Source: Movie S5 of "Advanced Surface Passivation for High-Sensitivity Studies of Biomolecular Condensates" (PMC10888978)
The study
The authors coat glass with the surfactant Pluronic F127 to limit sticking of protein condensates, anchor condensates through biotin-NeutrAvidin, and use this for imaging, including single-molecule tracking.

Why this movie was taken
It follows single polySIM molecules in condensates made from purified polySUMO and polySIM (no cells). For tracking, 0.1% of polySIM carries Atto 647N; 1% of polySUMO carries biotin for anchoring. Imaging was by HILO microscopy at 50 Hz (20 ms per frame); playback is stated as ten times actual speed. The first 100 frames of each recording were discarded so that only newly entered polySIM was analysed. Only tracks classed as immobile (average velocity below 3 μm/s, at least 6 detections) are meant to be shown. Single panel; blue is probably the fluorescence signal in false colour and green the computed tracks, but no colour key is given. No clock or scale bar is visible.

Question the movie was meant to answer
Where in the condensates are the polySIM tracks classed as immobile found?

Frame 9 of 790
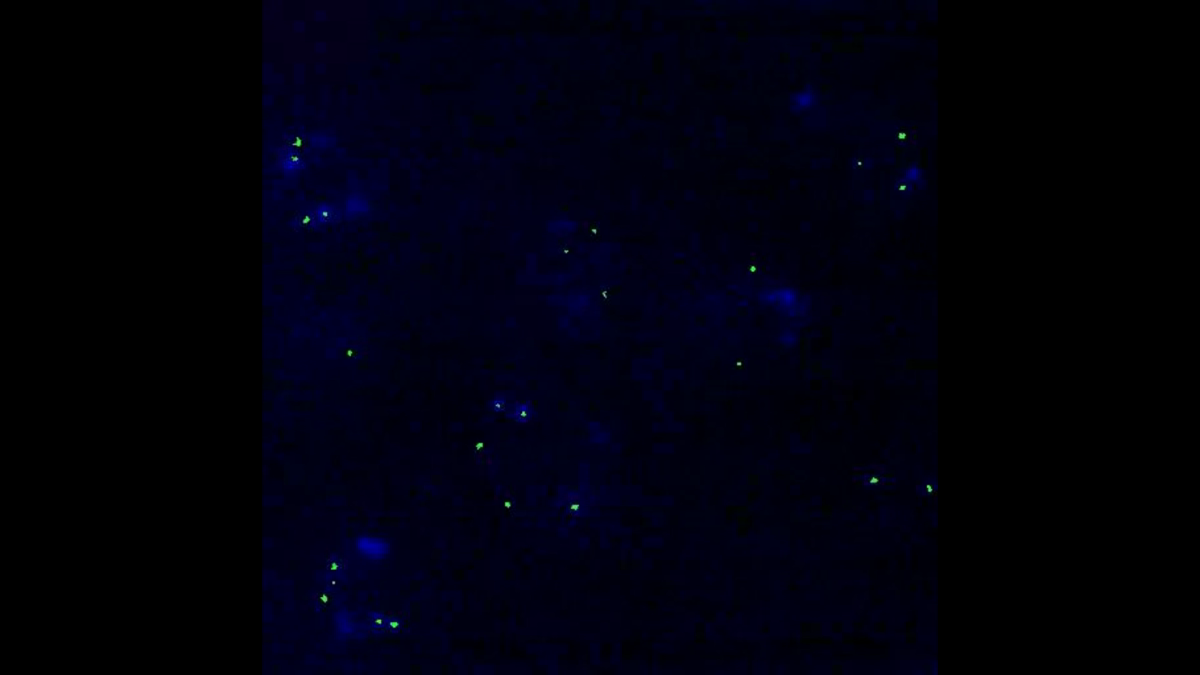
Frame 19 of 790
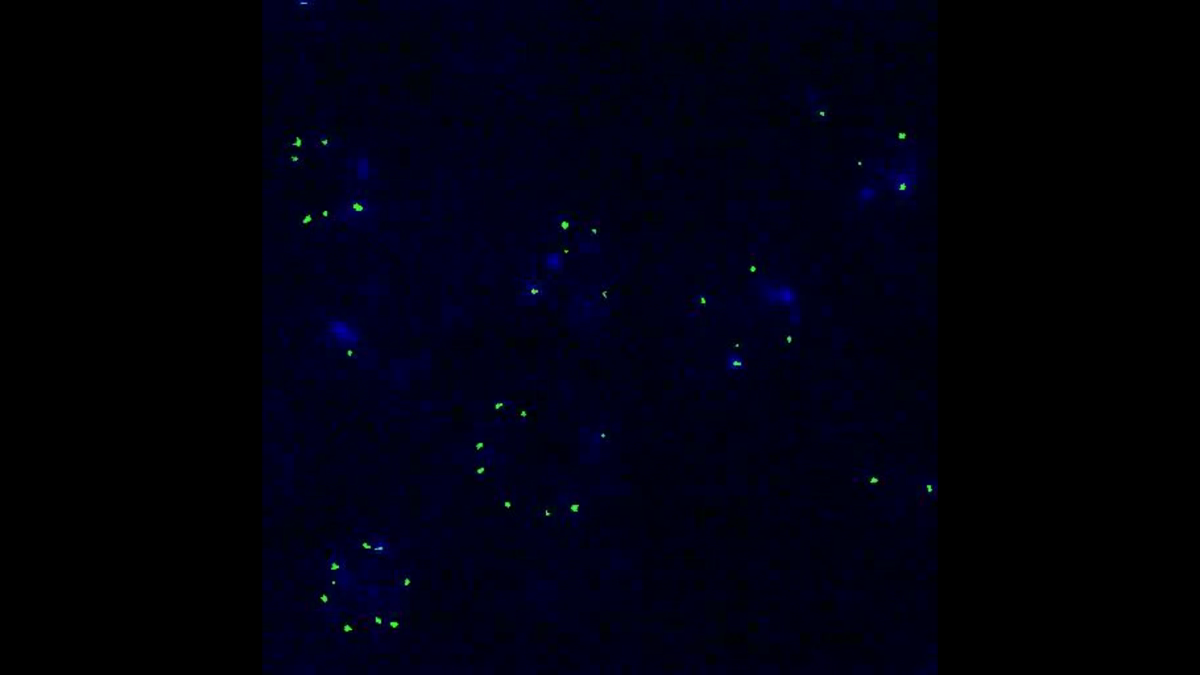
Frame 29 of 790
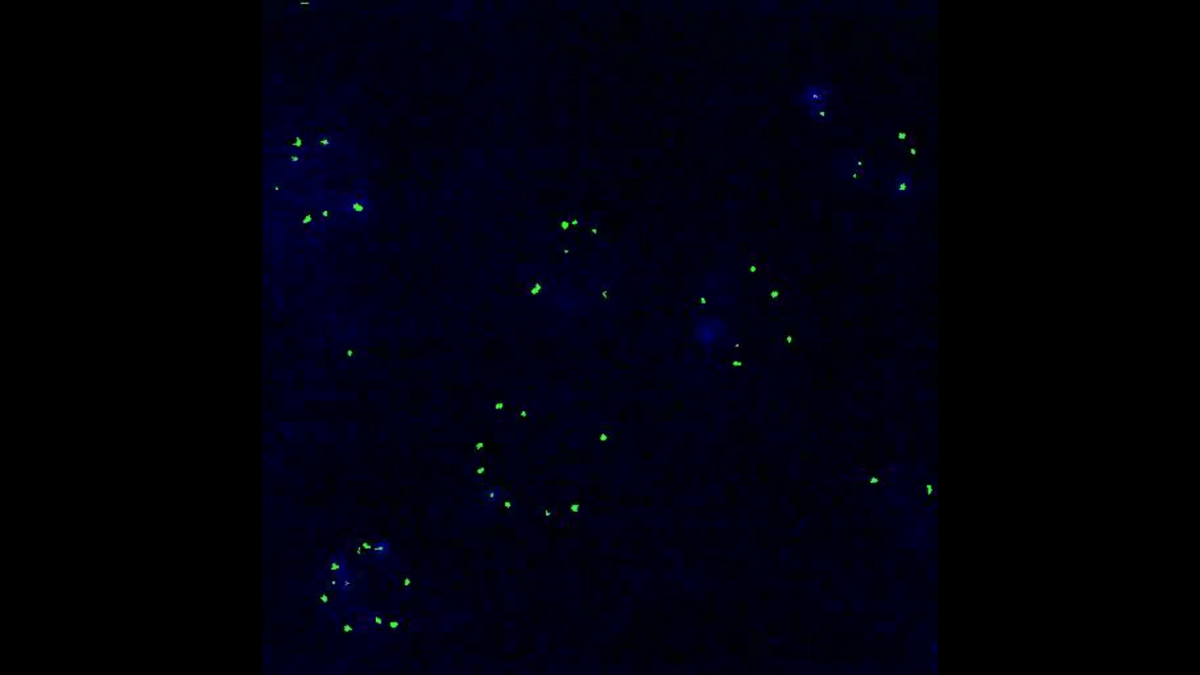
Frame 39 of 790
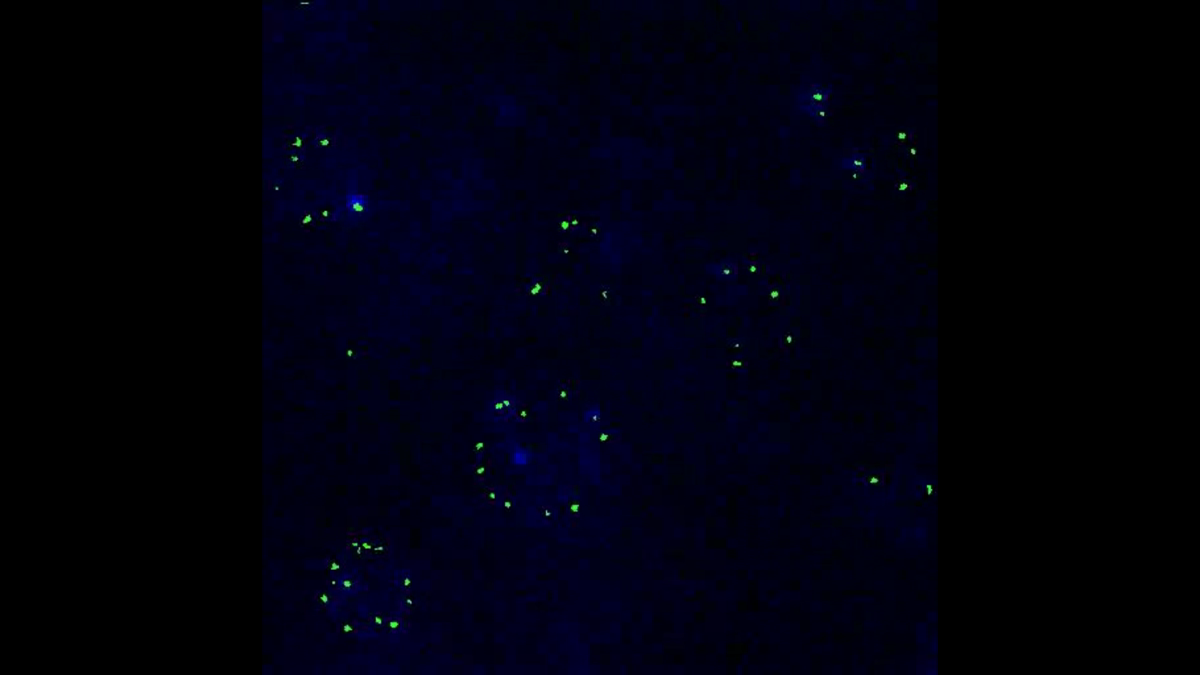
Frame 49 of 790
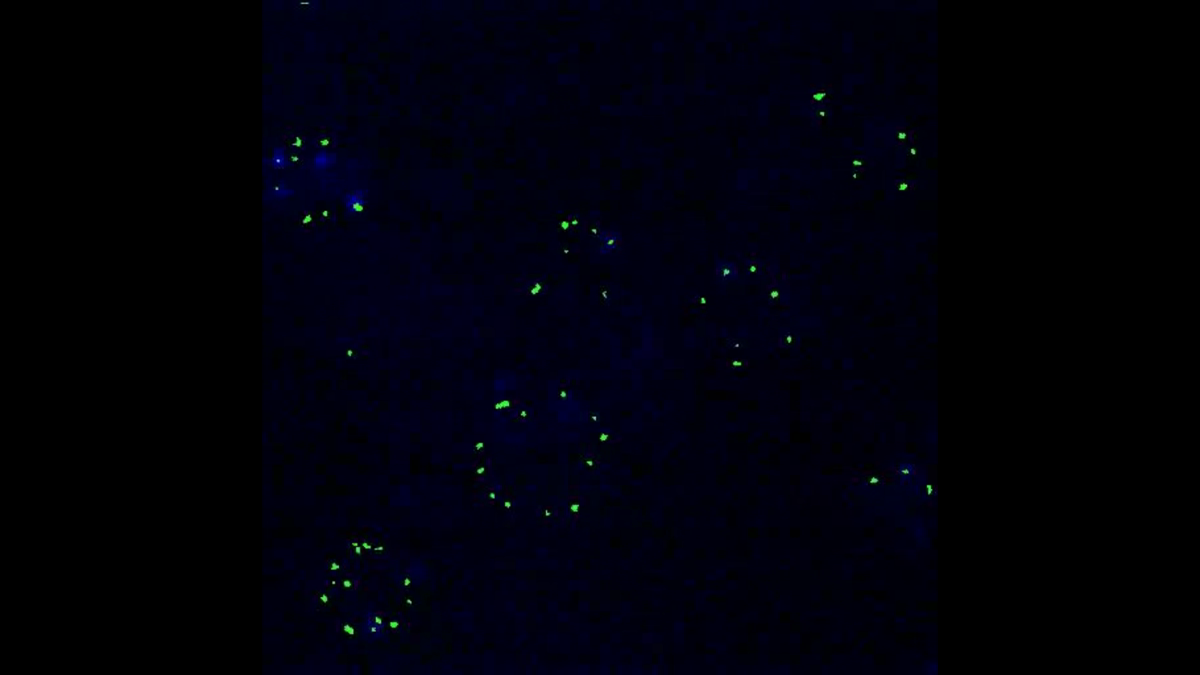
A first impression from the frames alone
Slow polySIM is concentrated in a narrow shell at the condensate edge. Compact immobile tracks build closed rings independently in every larger droplet, with sparse interiors and almost no tracks on the passivated glass between droplets. Random glass sticking would not draw rings. My earlier notes put 75 to 87% of track area in the outer quarter of the radius, and the companion mobile tracks fill the interiors. A homogeneous liquid would not be expected to hold molecules preferentially at its rim. Unpaired SUMO sites at the interface, an ordered or denser surface layer, or pinning at the glass contact line could cause it (inference). HILO focus and the velocity filter could also bias the ring.

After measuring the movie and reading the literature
Protein molecules stall at the droplet rim
In seven of seven larger droplets made of two sticky proteins, molecules classed as stationary were denser in a thin band at the droplet edge, while moving ones spread through the whole droplet; the paper already plots this, and the cause is untested.

No independent recording, inert probe, second focal height or measurement of free binding sites is available here, so the cause of the ring is untested.

The ring itself is plain. In 7 of 7 larger droplets in this one field, immobile polySIM tracks start 2.9 to 6.3 times more densely in the outer 250 nm than in the core; mobile tracks in the same droplets give 0.66 to 1.14. The outer quarter of the radius is 43-44% of the area and holds 70-87% of immobile track pixels against 35-47% of mobile ones. The core is not empty: 122 of 381 immobile births lie there. Nothing lies on the glass between droplets, and the rim share stays at 0.63-0.71 over time.

Artefacts explain only part, if any. Simulated reflecting walls barely change the class of a track, and a thin slice through uniform stationary particles gives no ring. My own linking of early blue spots also puts slow molecules at the rim, 51 tracks against 7 deep inside. The tracked disc matches the bright-field outline and contact angles are high, which disfavours a ring at the glass contact line. Two results cut the other way. Spot density over the whole movie was inconsistent between droplets. Many deep mobile tracks are compact and the velocity cutoff lies near localisation noise, so some core molecules called mobile may really be stuck.

The reading that fits best is that arriving polySIM is held near the surface more often than in the core, although mobile molecules reach the core: the immobile-to-mobile ratio falls from about 4.9 to 0.12 inward in the mid-size droplets. More free SUMO sites, a stiffer layer or altered chains would each do this. That choice is inference.

The source paper already reports it. Fig. 5E and 5F show the green rim, the same 250 nm band and seven condensates (P=0.0005); Fig. 5G draws more sites at the periphery, and the text cites Movies S5 and S6. The supplement adds nothing on this experiment beyond movie legends. The journal version lists other mechanisms. S3 and S6 are the same recording as S5. Peripheral confinement is also known in FUS droplets. What is left as new is an area-normalised depth profile, with a peak near 90 nm in 6 of 7 droplets, which optical blur could also give.

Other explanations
1. Velocity cutoff and localisation noise. A fixed particle with an assumed 25 nm error already reads 2.2 um/s against a 3 um/s cutoff (simulation). Worse precision in the core could move stuck molecules into the mobile class, and compact deep mobile tracks leave this open. Against: my early-frame tracker still puts slow tracks at the rim, but its brighter-spot settings left too few fast tracks to judge. Material contribution 0.25; whole effect 0.1.

2. Wall confinement. Simulated reflecting diffusion changes the below-cutoff fraction by at most 0.04 between rim and centre, with no density enrichment (0.70-0.98). 0.05 as main cause.

3. HILO slice. A thin slice through uniform stationary particles gave a ratio of 0.92, no ring; the slice can draw a surface layer as a ring but needs the layer. Lensing and uneven illumination untested; mobile tracks in the same optics are flat beyond 80 nm. 0.1.

4. Pinning at the glass contact line. Tracked disc matches the bright-field outline by eye (one droplet measured); contact angles roughly 150-160 degrees by eye put the contact circle well inside. 0.05.

5. First-contact capture with uniform sites. All molecules enter through the surface. Flat mobile births and steady rim share argue against it, but do not exclude a difference between arriving and resident molecules. 0.2, overlapping the best reading.

6. Surface clusters or aged skin. Untested. 0.1.

7. Sticking to glass. No tracks between droplets. Rejected.

These are not exclusive.

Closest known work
Nearest: PMC10888978 (source, opened): the same result, very likely the same seven droplets. Left as new: only area-normalised density, a depth profile and a wall-confinement simulation.

PMC11145189 (PNAS version, opened): same data; calls it preliminary and lists viscoelasticity, polySUMO conformation and surface tension as alternatives.

PMC12047979 (opened): single-molecule tracking in tethered FUS droplets; confining nanodomains gather into a peripheral shell with ageing. Same: confined molecules at the rim. Differs: protein, and ageing or guest molecules promote it.

PMC10526803 (opened): mRNA held at RNP granule boundaries. Differs: RNA in cells.

PMC11424094 (opened): theory and simulation of interface resistance; free stickers govern capture. No rim trapping measured.

PMC9748015 (opened in passages): simulated expanded chains at interfaces. Analogy only.

PMC12262706: abstract opening seen in search only.

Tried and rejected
Blue-signal tracking over the whole movie: all-spot ratios 0.76-2.49, unreliable because overlays hide or mimic spots; I used early frames. Even there, brighter-spot thresholds left few fast tracks (for example 9, 4 and 1 by depth), so they cannot test mobile molecules. Mobile-only edge: immobile ratio 3.2-10.4, mobile 0.8-1.42 (above 1 in 4 of 7), with 8-35% of immobile births outside that hull; so whether mobile tracks are slightly rim-poor or rim-rich depends on the edge, but the immobile excess stays in 7 of 7. Track-extent test for misclassification was inconclusive and not in my favour. No repeated frames among those kept. Wall confinement, contact-line pinning and glass sticking disfavoured.

